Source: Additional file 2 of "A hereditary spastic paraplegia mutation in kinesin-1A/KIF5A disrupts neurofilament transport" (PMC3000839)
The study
The authors culture cortical neurons from newborn (P0) mice, introduce GFP-tagged neurofilament protein M (GFP-NFM) by electroporation, and film neurofilaments in axons by time-lapse. They compare neurons with GFP-NFM alone to neurons that also express wild type kinesin-1A or the N256S mutant linked to the spastic paraplegia SPG10.

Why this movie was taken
It is an example of what can be seen in these cultured neurons with GFP-NFM; the caption names no added kinesin. GFP-NFM is built into the neurofilaments, so the bright signal reports where they are; the neurofilament array in these axons has gaps. Single panel, widefield epifluorescence, 100x objective, greyscale. The axon is branched (a parent axon and daughter axons); proximal is left, distal is right. Field width 67 µm. The methods give 1 s exposures every 4 s; playback is 40 times real speed. No clock is printed.

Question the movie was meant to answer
Do the labelled neurofilaments change position in this branched axon over time, and if so, where, how and in which directions?

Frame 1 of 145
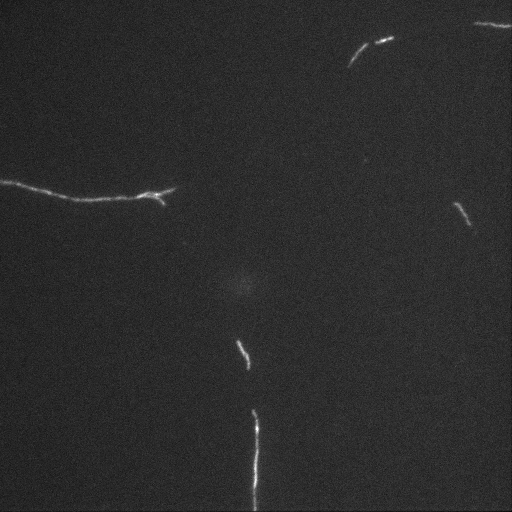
The axon holds its neurofilaments as a sparse, broken array that already extends into both daughter branches. Neurofilaments are long, flexible polymers built from NFL, NFM, NFH and, in neurons like these, alpha-internexin. GFP-NFM co-assembles into them, so the signal marks polymer, while the axon membrane and microtubules remain unseen. The dark stretches are therefore probably continuous axon lacking labelled neurofilaments, rather than breaks in the axon.

In the parent axon, neurofilaments overlap in a continuous run of over 20 µm, then splay at its distal end into two short prongs, which probably mark the branch point, with polymer entering each daughter. Beyond it, isolated pieces about 2.5–4 µm long, each perhaps a single filament or a few overlapping ones, lie along what are presumably the daughter axons, and a longer array occupies the distal part of the lower one.

Other work indicates that neurofilaments ride microtubule tracks in fast bouts separated by long pauses, with kinesin-1 driving anterograde and dynein retrograde movement, so their average transport is slow. The gaps allow a single filament to be followed as it crosses them. One frame cannot separate moving from paused filaments; the coming frames test whether they move, which way, and which branch they take.

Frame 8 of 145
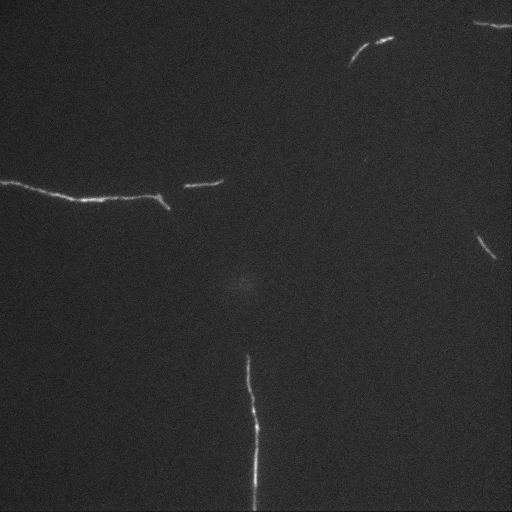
Neurofilaments are now moving distally on several paths at once, over about 28 s. At the fork, a filament roughly 5 µm long slides out of the upper prong into that daughter, crosses into the gap at about 0.4–0.5 µm/s, then stalls. This supports the fork as a true branch point, while the lower prong creeps less than 1 µm into its own daughter. In the parent axon, a bright stretch enters from the proximal side and advances about 11 µm in 20 s, probably a filament sliding over stationary ones and adding its GFP-NFM signal.

In the lower daughter, the short piece first lengthens from its leading end and dims, so it was probably folded or made of overlapping filaments, then runs distally to meet the longer array. Another isolated filament advances about 5 µm, with slower spells, while the pair in the upper daughter stays put.

Such intermittent runs fit motor-driven transport, probably by kinesin-1; polymer growth would not move both ends.

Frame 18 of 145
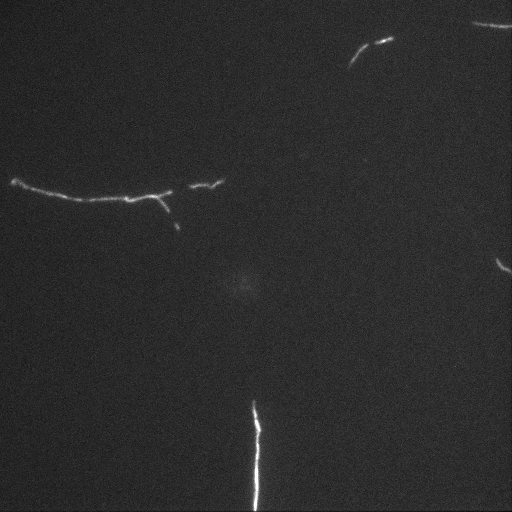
Neurofilaments keep moving distally over most of these 40 s, so the branch point now feeds both daughters, but in the last 4 s a large load arrives in the lower daughter from its distal side. The bright stretch in the parent axon hardly moves at first, then slides forward at about 0.3–0.4 µm/s and emerges as a new upper prong; its GFP-NFM signal leaves the parent with it, supporting a filament riding over others. A piece about 1 µm long separates from the lower prong into the other daughter: probably a short filament leaving an overlap, though severing is possible. At the proximal side, the array's trailing end enters view with a bright, perhaps folded tip, then stalls, opening a gap behind it.

In the lower daughter, the newcomer's trailing end is drawn distally by about 6 µm in bursts, and the array brightens where the two probably overlap. Then, between the last two frames, GFP-NFM jumps along the distal array, raising the daughter's total signal by about a third. Nothing in view supplies that polymer, so a bright filament or group has probably run in retrogradely from beyond the distal edge, covering at least 8 µm in one step, at 2 µm/s or more unless an interval was longer than stated. Dynein is the likely motor.

The filament that stalled beyond the fork kinks while its front stays put, suggesting a held leading end and drive from behind. The distal pair remains paused, so neighbouring filaments are regulated individually.

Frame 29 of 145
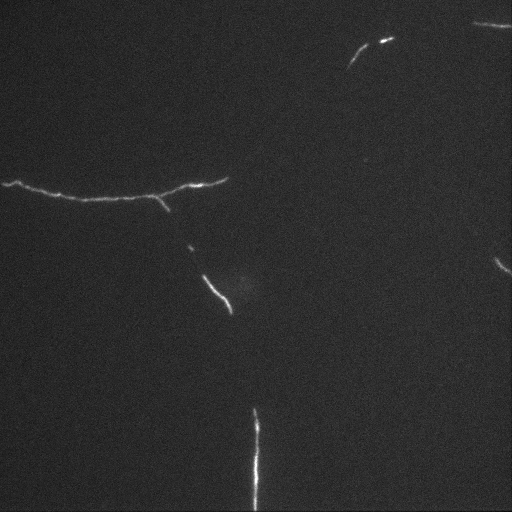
A filament is now travelling retrogradely through the lower daughter, the first run against the prevailing direction that can be followed end to end. It is probably the bright load that had just come in from beyond the distal edge: its leading end pushes out of the distal array, then the whole filament, about 6 µm long, breaks clear and crosses the gap toward the fork at roughly 1 µm/s before slowing to intermittent creeping. Both ends move together, and the array left behind falls back to near its brightness before the load came in, so a filament has slid over the array rather than grown from it, and it is not the dimmer newcomer reversing. Axonal microtubules point plus end distal, and plus-end comets in these cultures run only distally, so dynein is the probable motor.

Within the lower array, a bright stretch meanwhile spreads distally, perhaps the earlier newcomer continuing outward. The short filament released at the fork pauses, then creeps distally about 3 µm, so it and the retrograde filament approach each other along what appears to be the same axon: direction is set per filament, not by bulk flow.

In the upper daughter, the new prong closes the gap to the stalled, kinked filament, and GFP-NFM brightens where they probably overlap. The parent array's hooked trailing end extends proximally by about 1 µm, probably unfolding.

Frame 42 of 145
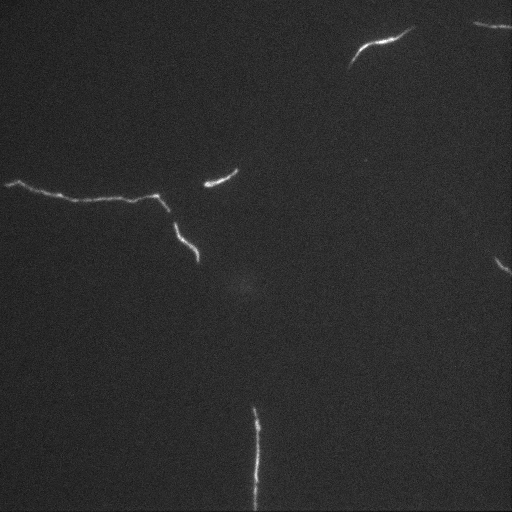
Retrograde transport now runs in both daughters while anterograde traffic continues. In the upper daughter, a filament about 8 µm long arrives from beyond the distal edge of view: GFP-NFM on the distal array doubles and then nearly trebles, and returns to its starting level once the filament has slid free. It moves proximally in bursts of roughly 0.3 to 1.6 µm/s until it overlaps the paused pair. The 6 µm filament in the lower daughter stays nearly still for most of the 52 s, then jumps about 8 µm toward the fork in 8 s and bends: a pause-and-run pattern consistent with dynein re-engaging.

Before that jump, the short filament meets it; a similar short piece soon emerges distally and seems to reach the lower array. They probably slid past each other, perhaps on separate microtubules. In that array a bright overlap passes out of view distally, leaving about the signal the resident array had at the start, so the earlier newcomer has probably moved on anterogradely.

The upper prong pulls fully clear of the parent axon. Its rear advances more than the front beyond it, so filaments bunch into a bright, probably overlapped or folded piece. A brighter spot then travels along the parent array to the fork at about 0.8–0.9 µm/s, probably another sliding filament.

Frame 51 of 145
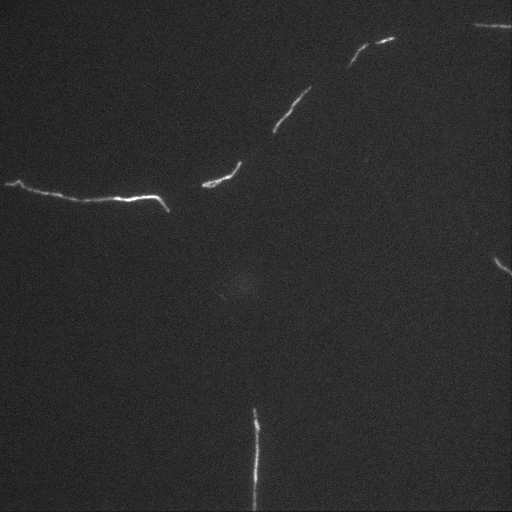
A filament has now returned from the lower daughter to the parent axon, so the branch point carries retrograde as well as anterograde traffic. The 6 µm filament slides over the lower prong, halts at the fork for about 16 s, then enters the parent within 8 s at roughly 0.8 µm/s. The stationary prong is left exposed and GFP-NFM in the parent rises by more than half where the filament now overlaps the array.

In the upper daughter, the 8 µm filament slides out of the paused pair, steps back distally by about 2 µm for one frame, then runs proximally in bursts up to about 1.1 µm/s and pauses in the gap. The pair stays behind, dimmer, so dynein probably pulled just the one filament, with a brief switch of direction.

The spot that reached the fork proves to be a filament about 1 µm long: it enters the upper daughter, slows and joins the bunched piece, whose small proximal loop supports folding or side-by-side filaments. A faint speck, possibly a very short filament, creeps distally in the lower daughter, while both distal arrays hold still.

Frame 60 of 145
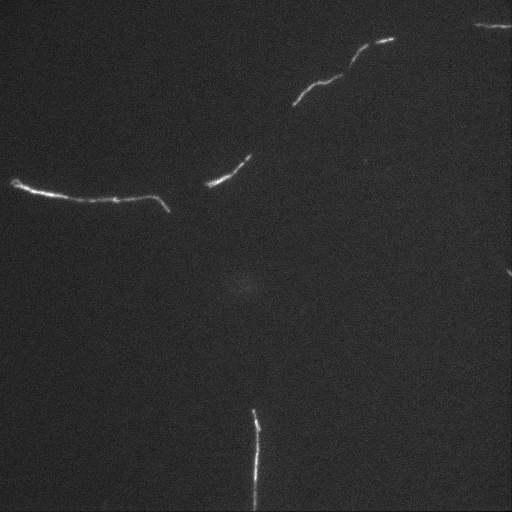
The filament that returned from the lower daughter continues its retrograde journey, carrying its bright overlap about 12 µm proximally along the parent axon. It sits near the fork for most of the interval, then jumps in a single step, leaving the distal parent array dimmer but in place while the parent's total GFP-NFM stays the same. That is good evidence for one filament sliding over stationary ones, probably pulled by dynein. The implied 3 µm/s is unusually fast, and since other filaments jump too, an unrecorded gap could inflate it. A bright spot about 1 µm long stays where its front had paused, perhaps a short filament or fold, and the array's proximal end is now a bright knot, perhaps a folded filament tip.

In the upper daughter, the 8 µm filament reverses, creeping about 1 µm distally and then advancing another 2–3 µm toward the paused pair at constant length. This suggests the balance shifted from dynein to kinesin on one filament. The bunched piece loses its loop and extends distally by nearly 2 µm, probably as a short filament slides forward.

The faint speck in the lower daughter runs 12–13 µm distally at about 0.4 µm/s and vanishes at the stationary array, probably joining it. The isolated filament near the distal edge, paused since early in the movie, also resumes and starts to leave view distally.

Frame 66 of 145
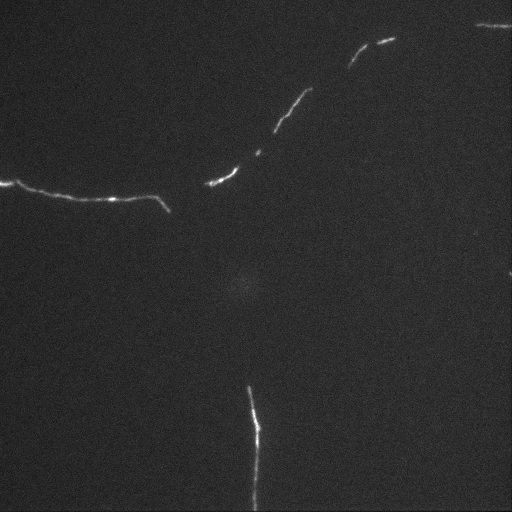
Retrograde transport now clears the overlap from the proximal parent axon. The loop at the array's proximal end opens, while another filament creeps in from the cell-body side. In the last 4 s, about 7 µm of bright overlap leaves for the proximal edge of view and only the thin stationary array remains, so the returning filament probably moved on past the newcomer. In that same step the lower daughter's array pushes a tip about 3 µm toward the fork and its bright overlap shifts proximally, probably as another filament slides that way. These paired jumps again allow an unrecorded gap, so the speeds are uncertain.

In the upper daughter, the 8 µm filament reverses again, runs proximally about 4.5 µm in 8 s, then pauses. Its motors therefore seem to switch direction repeatedly, with dynein now prevailing. The bunched piece shortens as a filament under 1 µm separates ahead of it, supporting a short filament sliding forward, though severing remains possible. The distal pair stays paused.

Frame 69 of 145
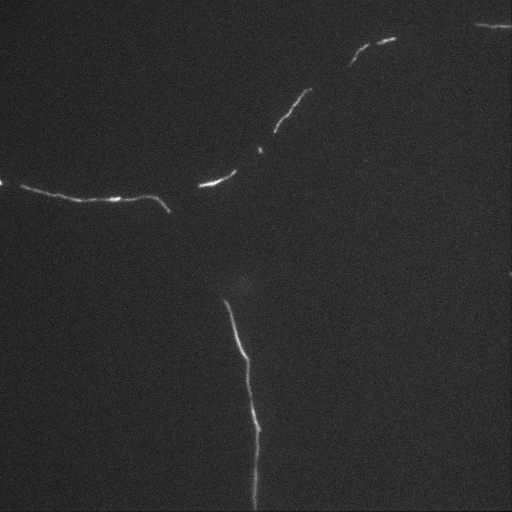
Polymer in the lower daughter now makes a fast retrograde run, probably pulled by dynein. Its tip advances about 12 µm toward the fork in 12 s, at roughly 0.8 µm/s rising to 1.3. A bright stretch travels with it at a nearly constant distance behind the tip, acting as a mark on the polymer. That shows sliding rather than growth at the end, and the stretch is probably a fold or a second filament carried along. The daughter's total GFP-NFM rises by about 40% as the tip advances, so polymer is also being drawn in from beyond the distal edge; the array is probably moving as a whole rather than releasing one filament. A second bright patch stays at a fixed bend that has been bright since the first frame, perhaps a short paused filament that the moving polymer slides over. The moving polymer also takes up a kink at a fixed place as it passes, so it is following the axon's path.

At the proximal side, the bright filament end backs out of view and a gap of over 2 µm opens, so retrograde traffic continues there. In the upper daughter, the bunched piece shifts up to 1 µm proximally, while the 8 µm filament stays paused.

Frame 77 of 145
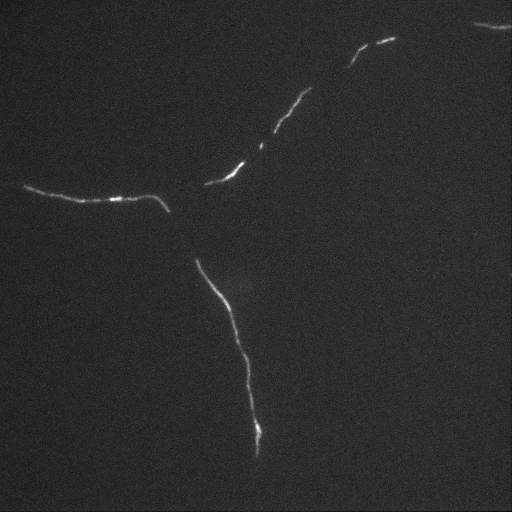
The filaments in the lower daughter continue toward the fork, but as stop-and-go retrograde transport. The leading tip slows, holds and briefly backs up by under 1 µm with a bright, probably folded end, then runs about 5.5 µm in the last 8 s at roughly 0.7 µm/s. The trailing end, now in view, pauses with it and then follows by over 4 µm, leaving dark axon behind, so the whole array that earlier held still is travelling. A narrow dim gap about 5–6 µm ahead of the trailing end moves with the polymer and roughly keeps that distance; probably a shorter filament follows a longer one end to end in the same convoy. The bright patch at the bend stays put as this gap slides through it, which supports a separate, paused short filament there.

In the upper daughter, the bunched piece's bright stretch shifts distally within about 16 s, exposing a thin tail. One filament probably slid forward over another, reversing the recent proximal shift.

The bright proximal end leaves view, while the parent array, the 8 µm filament and the distal pair stay paused.

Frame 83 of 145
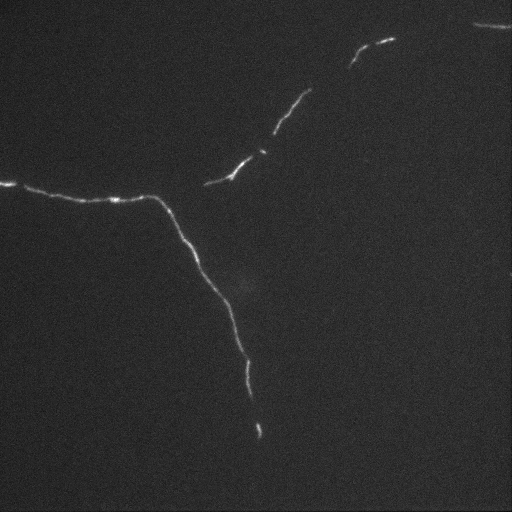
The lead filament has crossed the last gap in the lower daughter and reached the prong at the fork, a second retrograde delivery to the branch point. After a brief hold it runs about 7 µm in bursts of roughly 0.2–0.6 µm/s, and the bright stretch on it shifts by the same distance, so the polymer slides as a unit, probably under dynein. The frames do not yet show whether it has entered the parent axon.

Behind it, the convoy's tail moves about 8 µm toward the fork, keeping its distance from the dim gap ahead, so the convoy holds together. As the tail slips past the bend it uncovers a piece about 2 µm long, now alone across a 3–4 µm gap. This piece occupies the spot that stayed bright while polymer slid through, so it is probably the paused short filament suspected there; severing of the moving polymer is less likely.

Meanwhile a bright filament end enters the parent from the cell-body side, advancing about 2 µm anterogradely, so traffic remains bidirectional. In the upper daughter, the bunched piece extends distally by just over 1 µm and the short filament ahead tilts; the 8 µm filament and distal pair stay paused.

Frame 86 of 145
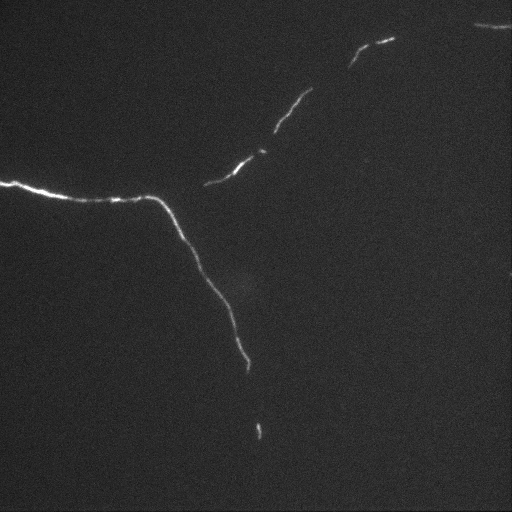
A fresh anterograde load is now entering the parent axon from the cell-body side while the lower daughter keeps delivering polymer retrogradely toward the fork. The bright filament end closes the proximal gap within 4 s and advances about 7 µm over the full 12 s, roughly 0.6 µm/s. The GFP-NFM signal behind its front far exceeds that of the thin parent array, so probably several filaments are sliding over the stationary one, perhaps driven by kinesin-1. A small side tip appears briefly as they meet, which also suggests side-by-side polymer.

In the lower daughter, the distal tail and the bright stretch ahead both shift about 3 µm toward the fork, fastest in the first 8 s, so the long polymer still slides as a unit. The short piece stays behind at the bend. GFP-NFM brightens through the fork and along the last 1–2 µm of the parent while the anterograde front is still over 10 µm away, so the retrograde lead end has probably just entered the parent.

In the upper daughter, the bunched piece loses its small spur, probably as a filament end slides distally into line. The other filaments there stay essentially paused.

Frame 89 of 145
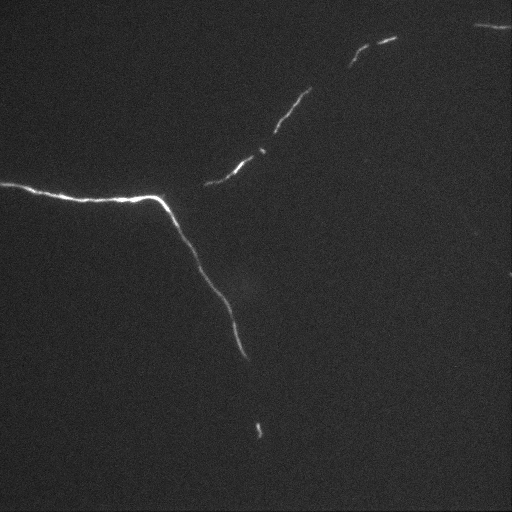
The anterograde load now sweeps through the parent axon to the branch point, probably under kinesin-1. Its front covers about 13–14 µm in 12 s, roughly 1.1 µm/s and twice its earlier pace, then bright GFP-NFM signal rounds the bend into the start of the lower daughter. The parent dims behind it near the cell-body side while a thin strand remains, so a finite group of filaments is sliding over stationary ones rather than the array growing. A faint spur at the fork points toward the upper daughter, perhaps one filament end splaying, so the route of the whole load is not settled.

The long polymer in the lower daughter pauses for about 8 s, then its tail and the bright stretch on it both shift nearly 2 µm toward the fork. Retrograde movement, probably by dynein, therefore resumes as the opposing load arrives; the two appear to overlap without blocking each other. The stranded short piece and the upper-daughter filaments stay essentially paused.

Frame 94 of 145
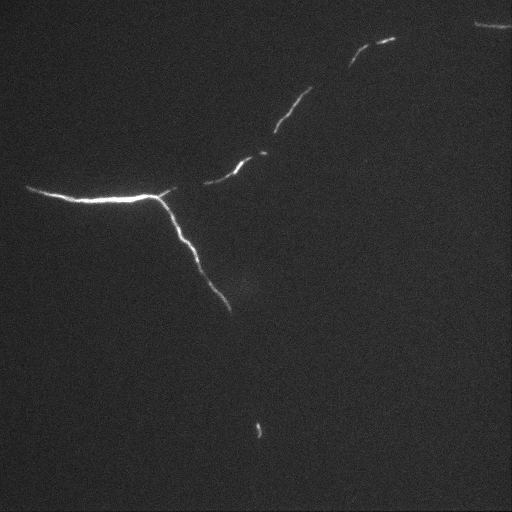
The branch point now distributes the anterograde load to both daughters, settling the route left open before. Over 20 s a prong about 2.5 µm long grows out of the fork into the upper daughter, with a faint speck ahead that it reaches, probably a dim filament end or a very short filament. Meanwhile the bright front in the lower daughter creeps on roughly 5–6 µm, slower than in the parent axon.

Against it, the long polymer's tail moves about 6.6 µm toward the fork: fast, then nearly halting, then about 2.5 µm in the last 4 s. Opposing filaments therefore slide past each other, probably under kinesin-1 and dynein, and the wavy kinks where they overlap may reflect strain.

In the parent, the load's trailing end enters view; then the proximal end dims while holding position, probably re-exposing the resident array. GFP-NFM brightens nearer the fork, where outgoing and perhaps returning filaments pile up.

In the upper daughter, the short filament only swivels into line; its longer neighbours stay paused.

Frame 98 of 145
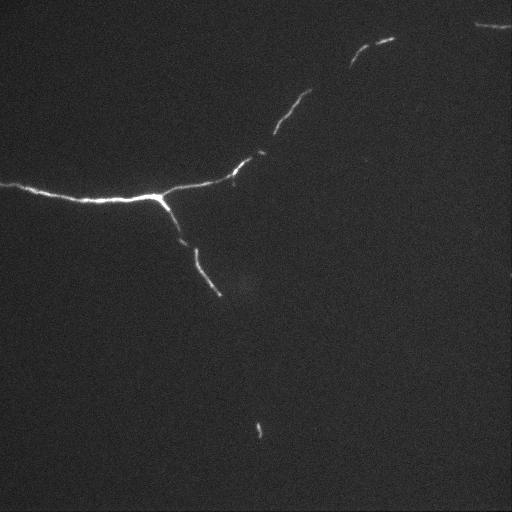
Opposing filaments in the lower daughter now pass and separate, so anterograde and retrograde polymer probably share this narrow axon without lasting obstruction. The long polymer's tail first draws in by almost 3 µm while the rear of the bright load shifts distally about 2 µm, stacking them into a compact overlap. That overlap then dims, leaving a piece about 7 µm long whose two ends move distally together by nearly 1 µm before pausing. The likeliest reading is that the retrograde filament slid out toward the fork and left the anterograde one behind, along with a fragment about 1 µm long. Severing is not excluded.

In the parent, GFP-NFM first crowds toward the fork, then spreads proximally and passes out of view toward the cell body, consistent with dynein-driven return.

In the upper daughter, the prong stalls little: it closes the gap to the bunched piece within 12 s, its last 2 µm in one step, and a small spur then splays from that piece. The 8 µm filament and distal pair stay paused.

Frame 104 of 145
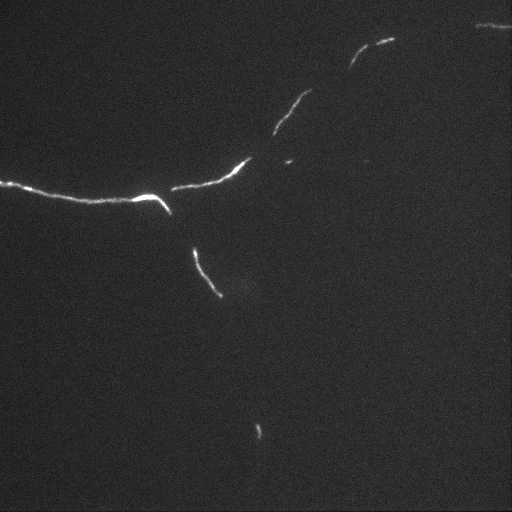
The retrograde filament clears the lower daughter while anterograde filaments leave and gather at the branch point. Its faint tail draws back about 2.5 µm in the first 4 s, opening a gap of over 5 µm and strengthening the sliding-apart reading. The 1 µm fragment left behind moves the other way, hooks onto the 7 µm piece and becomes a bright knot at its proximal end, probably folding or overlapping.

The prong in the upper daughter detaches and its rear ends about 2 µm beyond the fork; GFP-NFM brightens ahead, so this filament has probably slid over the bunched piece. The short filament in front then runs roughly 3–4 µm in 12 s, but off the line to the paused 8 µm filament, suggesting a further branch or a crossing axon.

In the parent, the bright overlap's rear advances about 7 µm toward the fork while the lower prong hardly lengthens, so filaments are probably bunching there. A side spur flickers proximally, without clear net direction.

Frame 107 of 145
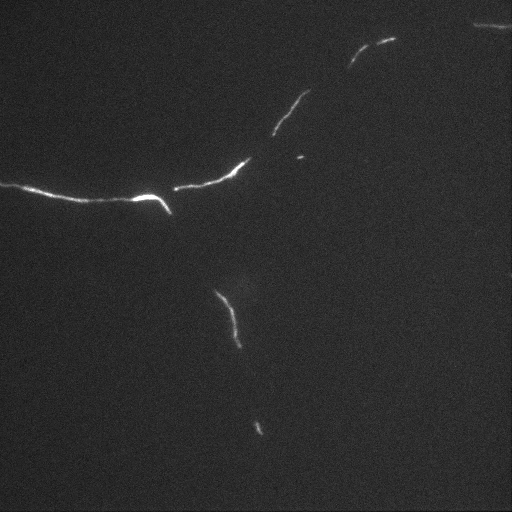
The 7 µm filament in the lower daughter breaks its pause and runs anterogradely toward the array's former territory, so its earlier encounter with retrograde polymer did not stop its transport. Its front moves distally by about 7 µm in 12 s, at a fairly steady 0.5–0.7 µm/s. Its rear lags by some 4 s as the bright knot dims and the polymer lengthens by about 1 µm, then follows at up to 0.8 µm/s. Force, probably from kinesin-1, therefore seems to act on the front or along the shaft, straightening the knot as slack is taken up. The stranded short filament ahead only swivels.

In the parent axon, a stretch of nearly 5 µm just proximal to the fork dims while the proximal 2–3 µm also thins and GFP-NFM concentrates between them. Filaments are probably sliding inward from both sides, or one is folding; the bright bundle at the fork stays put.

Beyond the upper daughter, the short filament creeps 1–2 µm distally, speeding up and still off the line of its paused neighbours, which strengthens the case for another branch or crossing axon.

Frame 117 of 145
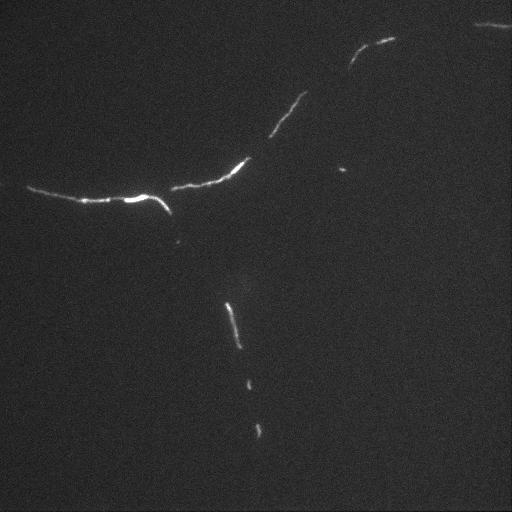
In the lower daughter, a short filament overtakes a longer one, showing that anterograde filaments are also driven individually. A bright patch moves along the paused filament over about 28 s, then leaves its front as a piece about 1 µm long and runs at 0.5–0.6 µm/s before stopping short of the stranded piece. It is probably the fragment that made the proximal knot, so the knot's earlier dimming was more likely this fragment sliding forward than slack straightening. The longer filament's front stays put while its rear draws in by over 2 µm and brightens, perhaps folding.

In the parent, the proximal overlap slides about 7 µm toward the fork, then slows; the array's trailing end follows into view, opening a 3–4 µm gap. The bright bundle at the fork shifts over 1 µm proximally, so polymer still converges. A faint speck, perhaps a very short filament, appears beyond the lower prong and stays there.

The off-line short filament runs almost 6 µm distally, further supporting another branch or crossing axon.

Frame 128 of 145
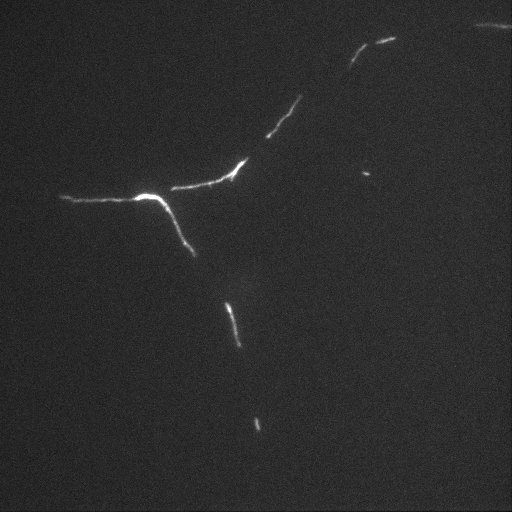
The branch point is now releasing its gathered filaments into the lower daughter, so the pile-up was temporary. The lower prong's tip runs about 3 µm in the first 8 s, absorbs the faint speck, then creeps to a total of roughly 6 µm. Behind it, the parent array's trailing end holds, then follows in steps by over 4 µm. GFP-NFM overlap empties from the proximal parent into the fork bundle, which itself shifts over 1 µm distally: anterograde sliding, probably kinesin-1 driven, rather than growth.

In the lower daughter, the short fragment apparently slides past the stranded piece and runs out of view, covering about 15 µm in 28 s at roughly 0.5 µm/s; an exchange of places cannot be excluded. Its earlier halt was therefore only a pause. The stranded piece later shifts under 1 µm proximally, and the 7 µm filament stays paused.

In the upper daughter, the 8 µm filament's distal end draws back by almost 1 µm while its proximal tip brightens, perhaps folding. The off-line short filament advances about 3 µm, then stalls.

